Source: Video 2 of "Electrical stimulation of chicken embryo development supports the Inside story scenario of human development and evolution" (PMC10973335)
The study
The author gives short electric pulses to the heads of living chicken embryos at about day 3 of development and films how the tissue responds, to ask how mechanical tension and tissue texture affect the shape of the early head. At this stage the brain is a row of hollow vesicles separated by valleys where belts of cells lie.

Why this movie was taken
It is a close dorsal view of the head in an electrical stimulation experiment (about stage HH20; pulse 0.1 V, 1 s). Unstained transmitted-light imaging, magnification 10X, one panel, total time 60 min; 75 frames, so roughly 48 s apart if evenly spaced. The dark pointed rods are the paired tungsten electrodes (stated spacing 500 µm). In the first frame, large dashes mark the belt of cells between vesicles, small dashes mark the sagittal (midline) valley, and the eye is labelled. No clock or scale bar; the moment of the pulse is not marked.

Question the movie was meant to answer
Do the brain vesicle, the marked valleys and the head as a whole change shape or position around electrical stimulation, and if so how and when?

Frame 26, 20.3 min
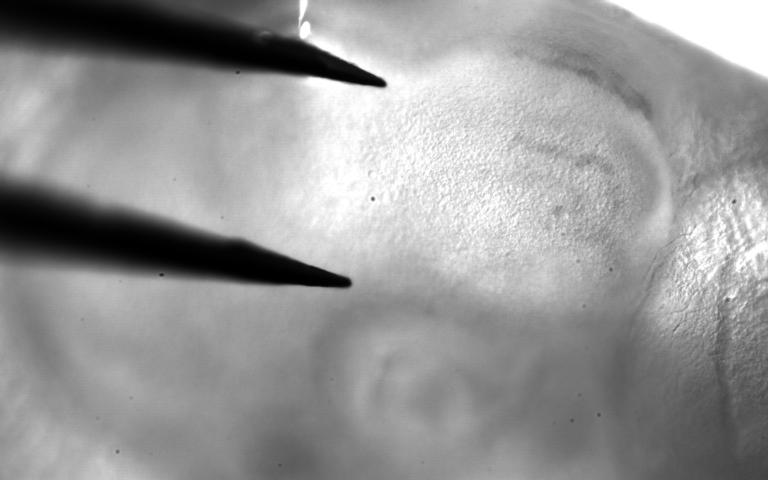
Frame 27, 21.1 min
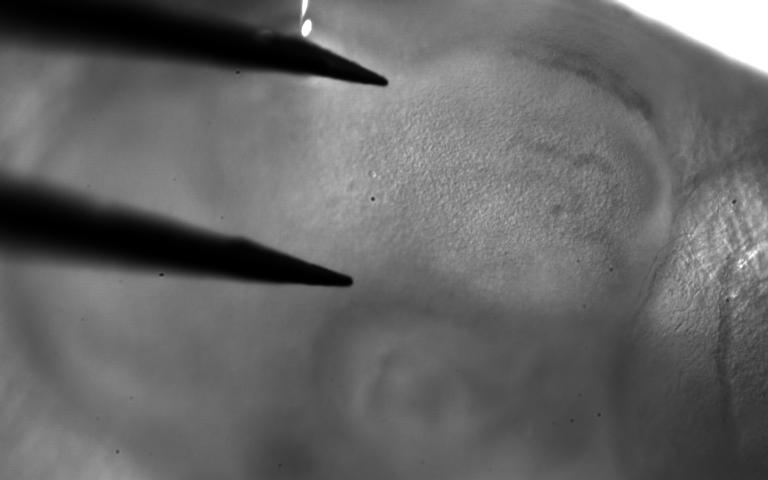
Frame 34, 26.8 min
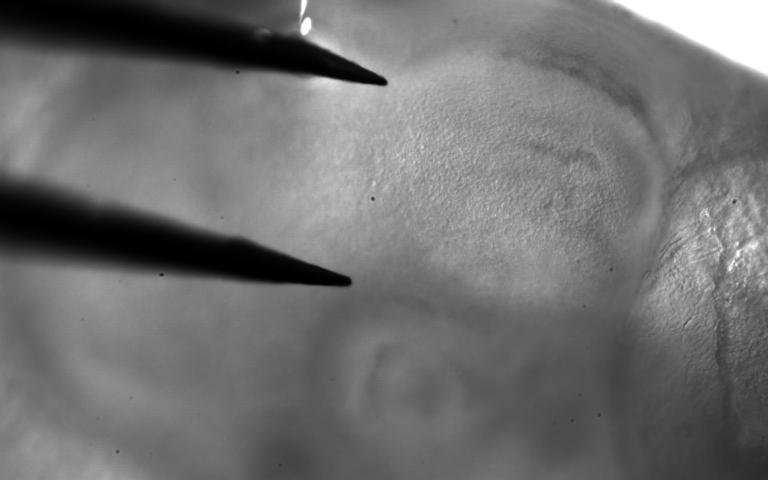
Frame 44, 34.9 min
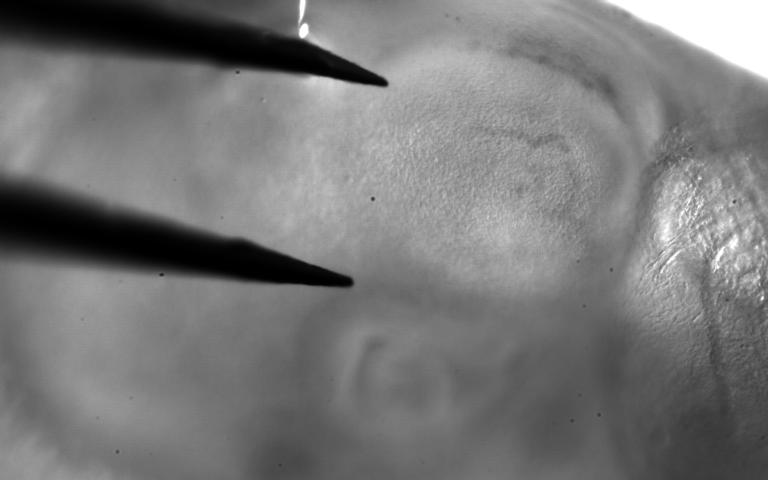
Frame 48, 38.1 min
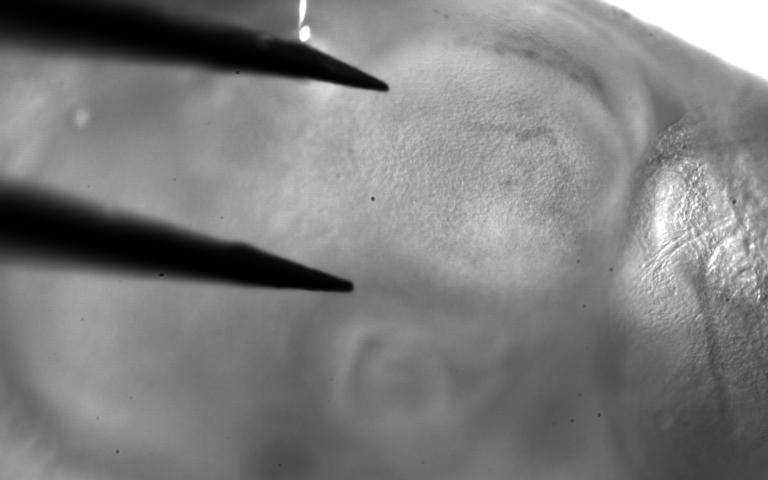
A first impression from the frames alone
The electrode tips look doubled at 28.4 min, at the start of the main acceleration: a possible unmarked event. Seen: in the 28.4 min close-up, both tips have a paler, ghosted end, as if two tip positions were recorded in one image. The other frames shown do not have this, and the nearby tissue is not obviously doubled. The vesicle moves about 4-5 µm per step up to 26.8 min, then speeds up to about 12 µm per step near 34 min. Inference: the electrodes may have been knocked, adjusted or pulsed during that exposure, and the tissue may have responded minutes later. A blended video frame is an equal alternative, and one coincidence proves nothing. It matters because the pulse time is not given and the steady creep started well before this frame.

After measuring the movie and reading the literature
Doubled electrode tips come from a shaking holder
In one frame both electrodes look doubled because they moved while the picture was being taken, most likely a shaking holder; milder cases occur elsewhere, and nothing shows that this movement made the embryo's head speed up.

Not testable first: no stimulator log, and no control film with electrodes but no pulse. So what shook the electrodes, and whether it mattered to the embryo, stays inferred.

The film shows a chick brain vesicle sliding back under a pair of electrodes. The first reader saw both tips doubled at 28.4 min and asked whether this marks a pulse or knock that made the tissue accelerate.

The doubling is real. In frame 36 both tips have pale ghosts, with edges twice the usual width (z = 8.4). Both are displaced by the same vector, about 4.3 px vertically. Blended video is excluded: cells and camera dust stay sharp where a simulated blend loses a third and a half of their contrast. Only the electrodes moved.

Nor is it unique. Blur exceeds z = 4 in 4 of 62 frames (24, 35, 36, 52), and the tips hop together by similar amounts all through the film (r = 0.996). In Video 5, the one other film where it can be tested, the rods are smeared in 7 of 22 frames, five of them well after the marked pulse, beside still tissue. The electrodes hang from a thin pole on a separate stage. A shaking pole is the best explanation, by inference.

The link to tissue speed is not shown, and not excluded. Speed is about 1.3-2.2 px per frame up to frame 34 and peaks at frame 43. Ramp fits bend at frames 26-32, before the ghost; step fits choose frame 35 in every window tried, and one window prefers the step. The onset therefore cannot be placed firmly on either side of the blurred pair 35-36. Across the three separate ghost events, mean speed change is no larger than at arbitrary times (p = 0.39-0.43), but three events give little power; frame 36 alone ranks 5th of 56, and frame 35 third. Two further points go against my reading: Video 5 also shows ghosts right at its marked pulse, and tip movement in y correlates weakly with vesicle movement (r = 0.32, uncorrected).

Other handling candidates come earlier: the tips slide about 9 px in frames 7-14 as drift begins, and brightness drops to 0.64 at frame 27. Neither dates the pulse. The first six frames are one repeated still.

The passages and figures I opened do not mention the ghost or date this pulse. Methods say electrodes are withdrawn within 3 s, yet here they stay for the hour. Stimulation timing in Video 2 is undocumented, and frame 36 does not resolve it.

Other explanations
1. Video or encoding blend of whole frames: about 1%. Simulation predicts a one-third loss of tissue contrast and half of dust contrast; neither is seen.
2. A touch, adjustment or pulse at frames 35-36 that caused or strengthened the acceleration: about 10%. For: strongest ghost, blur at 35 and 36, step fit at 35, ghosts at the marked pulse in Video 5. Against: ghosts 24 and 52 bring no acceleration (event test p = 0.39-0.43, only 3 events, low power); ramp fits bend earlier (26-32); no lasting tip shift (mean y 185.7, 186.8, 185.8 in 35-37); Methods describe one pulse then removal within 3 s, although this film does not follow that. Frames about 48 s apart cannot show a 1 s pulse.
3. Shared mechanical shaking of tissue and electrodes explains the speed change: about 2%. Against my reading, detrended tip y correlates weakly with vesicle y (r = 0.32, p = 0.01) and vesicle x (r = 0.32, p = 0.01); the other two pairs do not (p above 0.7), four pairs uncorrected. Irregular frame intervals or stage jogs could cause this.
4. Earlier handling: tips slide about 9 px in frames 7-14 as drift begins; brightness falls to 0.64 at frame 27, consistent with a lamp or exposure reset. Neither is a shown pulse.

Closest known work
PMC10973335 (opened): source; same films and electrodes, reports the contraction, not the ghost. It is the nearest paper opened. PMC9674774 (opened at keywords): chick face work citing an earlier electrical stimulation study by the same author; no passage on electrode vibration. PMC5713659 (not opened, abstract): camera motion blur in general; same optics, different subject. New here: only the check that this frame is a motion artefact; no new biology.

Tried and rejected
Whole-frame blend (simulated; rejected). Ghosts as predictors of acceleration (p = 0.39-0.43; blur against speed change r = 0.02). A single firm onset before frame 36: my first reading, weakened because the onset depends on window and model. Lasting tip displacement at 36 (none). First edge script used wrong coordinates. Two-copy fit of frame 24 against 28 failed because brightness differs. A first Video 5 width measure was unreliable for faint rods and replaced. The dust window tracker followed tissue, so dust was judged by contrast.

